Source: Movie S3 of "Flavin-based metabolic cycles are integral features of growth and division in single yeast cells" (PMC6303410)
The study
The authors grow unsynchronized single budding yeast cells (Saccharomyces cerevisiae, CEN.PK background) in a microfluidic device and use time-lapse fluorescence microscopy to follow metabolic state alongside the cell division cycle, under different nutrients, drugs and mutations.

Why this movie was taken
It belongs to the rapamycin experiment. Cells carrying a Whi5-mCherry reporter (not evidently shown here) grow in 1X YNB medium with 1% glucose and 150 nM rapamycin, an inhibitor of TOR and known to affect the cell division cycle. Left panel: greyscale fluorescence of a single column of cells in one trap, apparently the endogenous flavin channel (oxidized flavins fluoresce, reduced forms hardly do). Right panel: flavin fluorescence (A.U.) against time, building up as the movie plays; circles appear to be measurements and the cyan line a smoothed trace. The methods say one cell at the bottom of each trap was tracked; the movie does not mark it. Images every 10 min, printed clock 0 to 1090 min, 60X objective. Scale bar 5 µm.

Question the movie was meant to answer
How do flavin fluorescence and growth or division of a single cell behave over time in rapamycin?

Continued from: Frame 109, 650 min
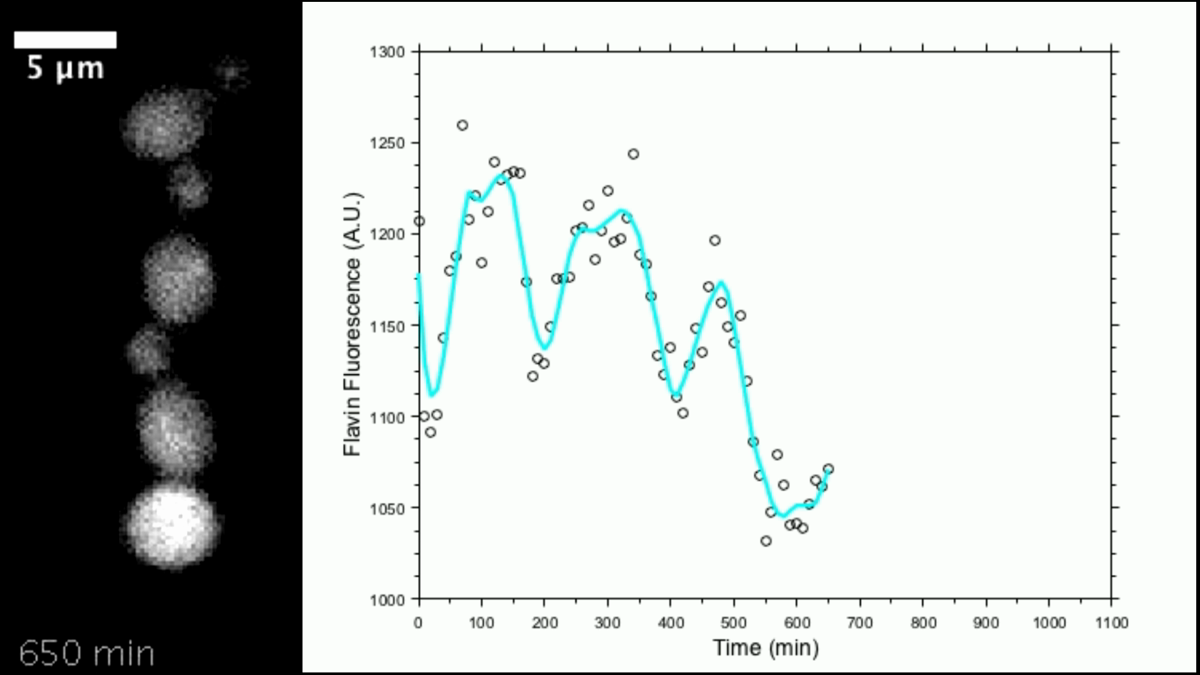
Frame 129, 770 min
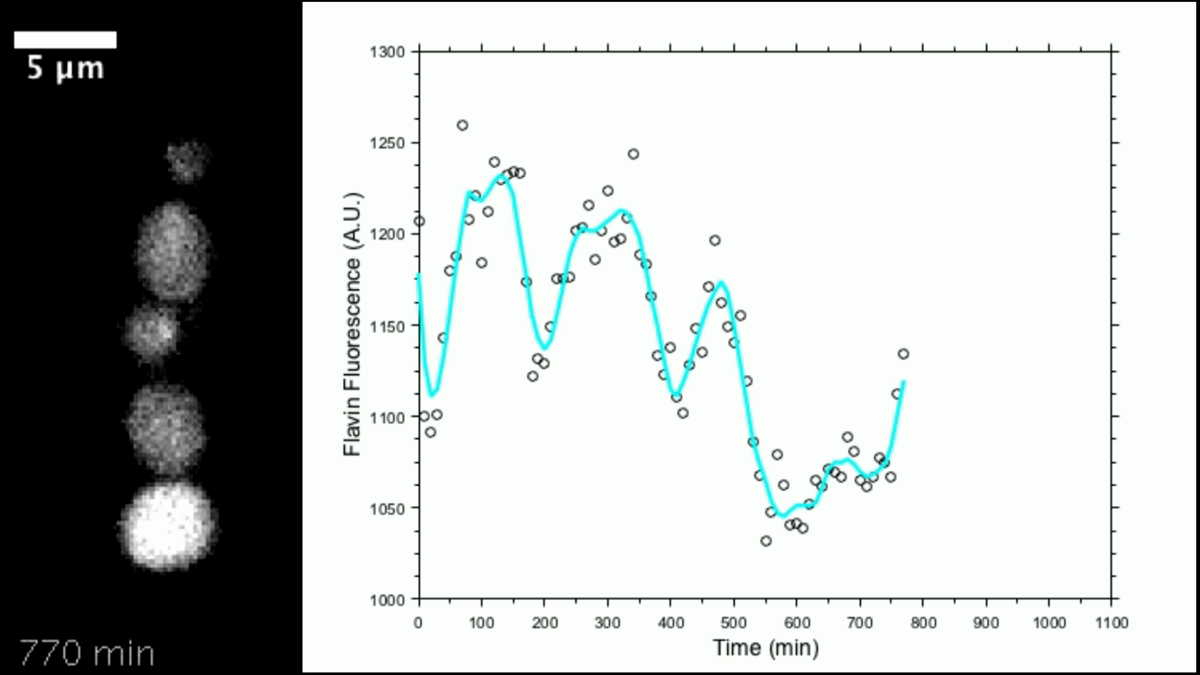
The tracked bottom cell's flavin pool stays mostly reduced for about another 100 min, then swings sharply toward the oxidized state. Its signal hovers between 1061 and 1089 A.U. until 750 min, then jumps to 1112 and 1134 by 770. The smoothed trace's small hump near 680 min is barely above scatter, so this looks more like a prolonged trough than a full cycle, and the rhythm has become irregular. Respiratory removal of electrons has probably overtaken supply at last. The steep rise shows that flavoprotein loss or bleaching cannot account for all of the earlier low. The cell above does not brighten with it, so the rise is not shared. The bottom cell, slowly enlarging again, remains unbudded.

The third cell's probable bud enlarges from about 2 to 2.7 µm and stays against it, supporting that parentage. The oval cell leaves between 720 and 730 min while its supposed newer bud remains, so that bud had either separated or was never its own.

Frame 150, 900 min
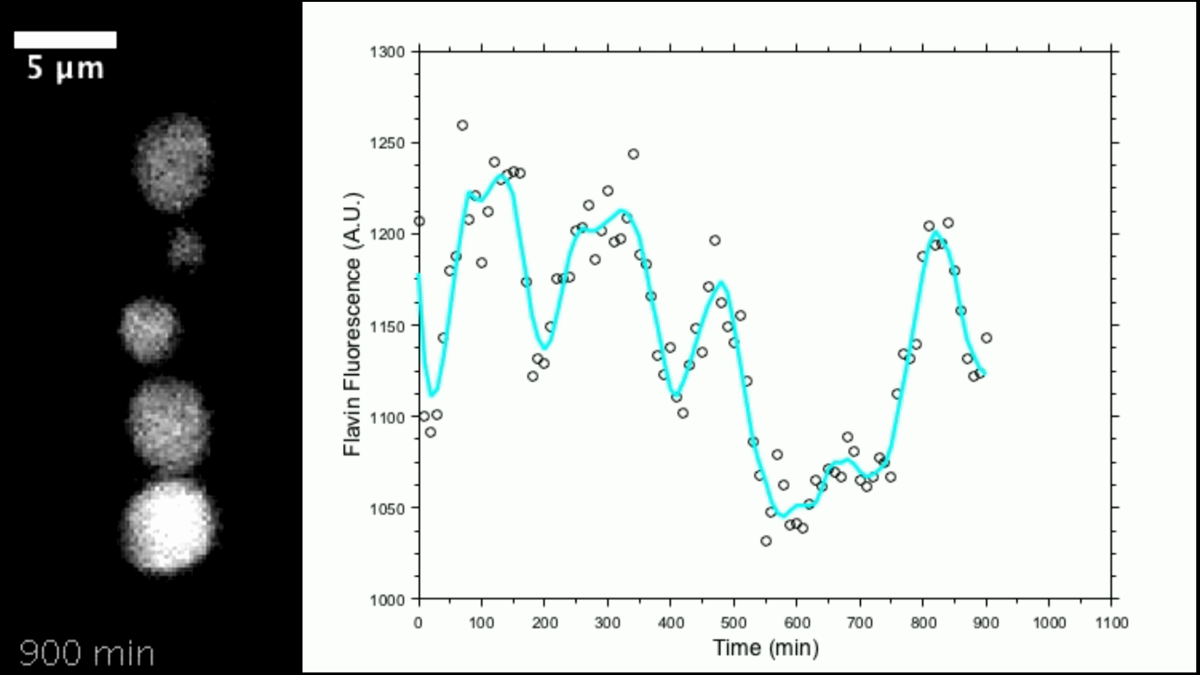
The tracked bottom cell's flavin pool completes a full swing, oxidizing strongly and then returning toward the reduced state. Its signal pauses near 1135 A.U. until 790 min, jumps to about 1204 by 810, holds until 840, then falls to about 1122 by 880. A single rise to 1143 at 900 does not yet mark recovery. Reaching almost its earlier highs argues against progressive flavoprotein loss or bleaching; electron supply and respiratory removal probably still alternate in dominance. The smoothed low near 720 min and this one are about 170 min apart, so I now think the small hump near 680 may have been a weak cycle. The bottom cell does not bud, and its outline enlarges by only a few percent.

The third cell's daughter, nearly 3 µm, parts from it. A new faint body emerges at their junction around 780-790 min and reaches nearly 2 µm. From 800 to 880 min it sits against the daughter with a gap to the larger cell, then comes free by 890 and follows the larger cell. It is probably another bud made in rapamycin, but it could belong to either: contact favours the daughter, the later movement the larger cell.

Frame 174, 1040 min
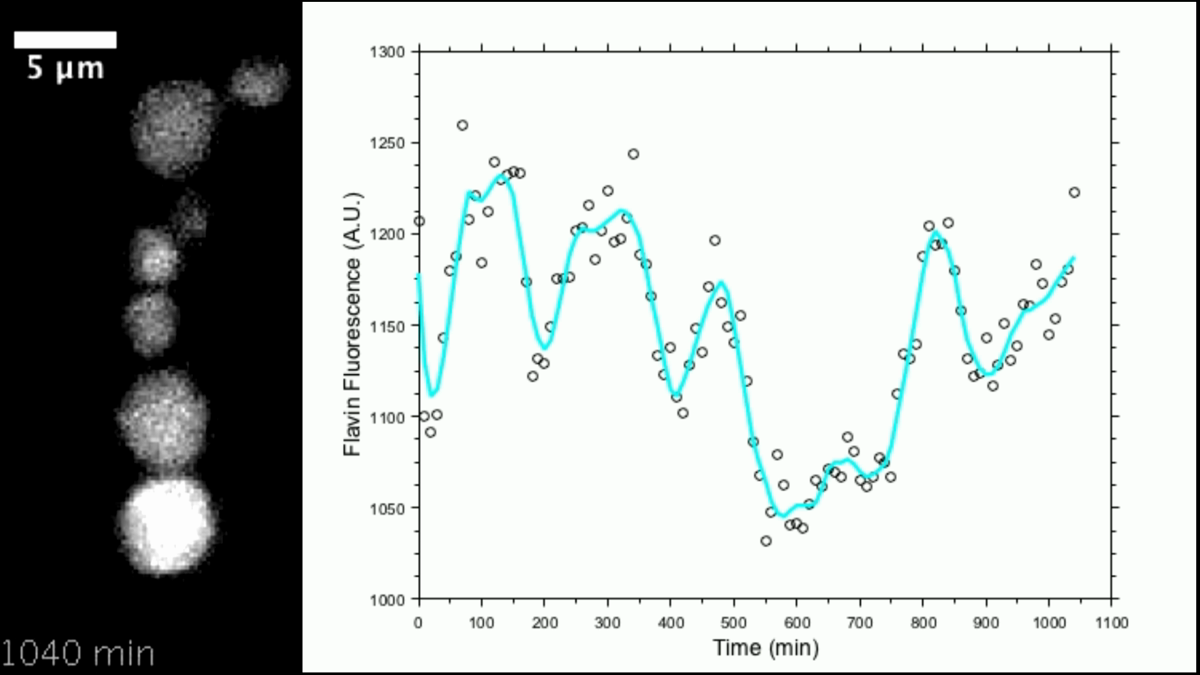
The tracked bottom cell's flavin pool drifts back toward the oxidized state. Its signal bottoms near 1117 A.U. at 910 min, then climbs unevenly to about 1181 at 1030, with one jump to 1223 at 1040. The trough is now better placed near 905 min, so I correct its distance from the 720 min low to about 185 min. Respiratory removal of electrons probably overtakes supply only gradually, because this rise takes over twice as long as the previous one. No new high is established yet. The cell remains unbudded while its outline grows slowly, by about 7% in area.

The second small cell to appear beside the third cell enlarges and brightens to about 2.8 µm long, follows that larger cell, then parts from it and reaches the first daughter, which has hardly grown. A faint new body appears at the junction of the larger cell and this second small cell around 1010-1020 min and stays against the small one, so again either could be its parent. New bodies near 600, 790 and 1020 min mean that budding continues slowly in this group of cells in rapamycin, though not necessarily from one mother. Another small cell comes into view beside the larger cell from 940 min; its origin is unclear.

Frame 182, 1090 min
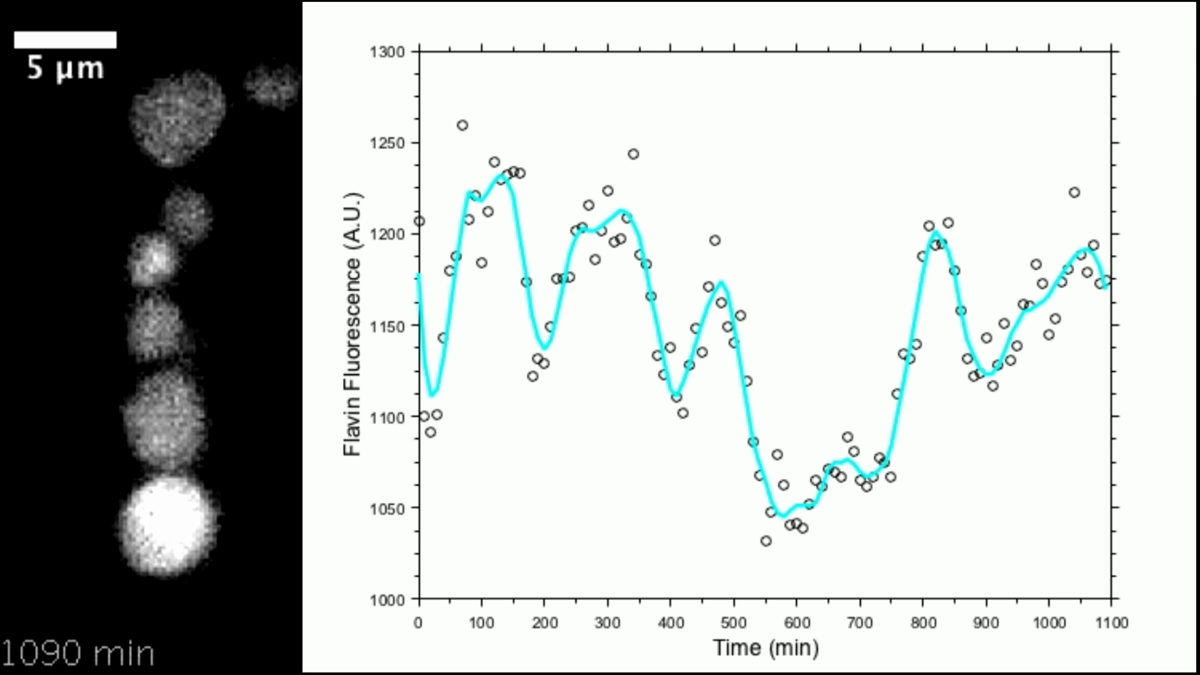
The tracked bottom cell's flavin pool stops its slow climb toward the oxidized state and may be starting to turn back. Its 1223 A.U. jump at 1040 min does not last: values scatter between 1173 and 1194, and the final small fall is too close to that scatter, and to the end of the smoothed trace, to mark a new reduction. Respiratory removal and supply of electrons are probably near balance. The smoothed high near 1060 min follows the last by about 240 min, so the rhythm remains irregular. Across 1090 min this cell swings repeatedly without budding, although it slowly widens from about 3.7 to 4.8 µm. Its redox rhythm therefore seems able to run while division is arrested but growth is not.

The newest small body grows from about 1.7 to 2.4 µm and ends against the second small cell, apart from the larger one, which weakens the case that the larger cell is its mother. Another faint body emerges from about 1070 min between the first daughter and the second cell from the bottom. It is probably one more new bud, of unclear parentage, so budding continues among the neighbours to the end.

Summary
Flavin cofactors shine when oxidized, so their signal follows the balance between electron supply from fuel breakdown and respiratory removal, as well as flavoprotein content. In rapamycin, the tracked cell swings repeatedly between oxidized and reduced states. It is the bottom cell: its own brightness follows the plot closely, that of the cell above does not. Its smoothed lows fall near 20, 200, 410, 580 and 905 min, with a weak one near 720. Highs reach about 1230 A.U. at 130 min and 1212 at 320, but the cell stays near 1030-1090 from about 540 to 750 min before recovering to 1200 at 820.

This cell widens from about 3.7 to 4.8 µm, mostly before 330 min and again slowly after about 600. It never visibly buds. The oval cell probably starts a bud near 480 min, and new small bodies appear around the third cell near 600, 790 and 1020 min, so rapamycin does not stop budding in every cell. Some cells leave the trap, which ends their records.

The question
In rapamycin, flavin fluorescence keeps oscillating in one slowly growing, apparently non-dividing cell. Lows come about 140-210 min apart, with variable height and shape. The plot completed at 1090 min shows the swings; the bottom cell at 0, 130, 520, 770 and 1090 min shows enlargement without a visible bud. The study's other movies carry dashed marks on the trace, and in the one examined closely the tracked cell visibly buds. This trace carries none.

The movie therefore supports a redox rhythm that can run without division. That agrees with other work in which hour-scale metabolic oscillations continue in yeast that do not go through the cell cycle [PMC9970877]. Limits remain: the 680-720 min cycle is weak, and a bud out of focus could be missed. Without Whi5 signal or a matched untreated cell beside it, the movie shows neither the cell-cycle stage nor what rapamycin changed.

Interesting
The bottom cell grows without budding. Its outline implies a roughly two- to nearly threefold volume increase; glow explains little of this, because the cell is equally bright at start and end. Size alone may therefore not suffice for Start under TOR inhibition, which in other work clears G1 cyclins and stabilizes the inhibitor Sic1 [PMC4579850]. I am fairly sure of growth, less of the cause. Brightfield volume with Whi5-mCherry, then drug washout, would test it.

Neighbours respond differently: the bottom cell stays unbudded while new buds appear around the third cell about 190-230 min apart, close to the bottom cell's redox interval. Not all need come from one mother, since the later ones sit against smaller daughters. A metabolic cycle might permit budding without forcing it. This is speculative; tracking flavin, buds and Whi5 in many cells would test phase coupling.

The cell above dims abruptly between 600 and 620 min while the bottom cell slightly brightens, so metabolic states may diverge in shared medium. I am only moderately sure, because focus may differ between cells. NAD(P)H imaging, focal stacks and a flavoprotein tag would separate redox, focus and content.

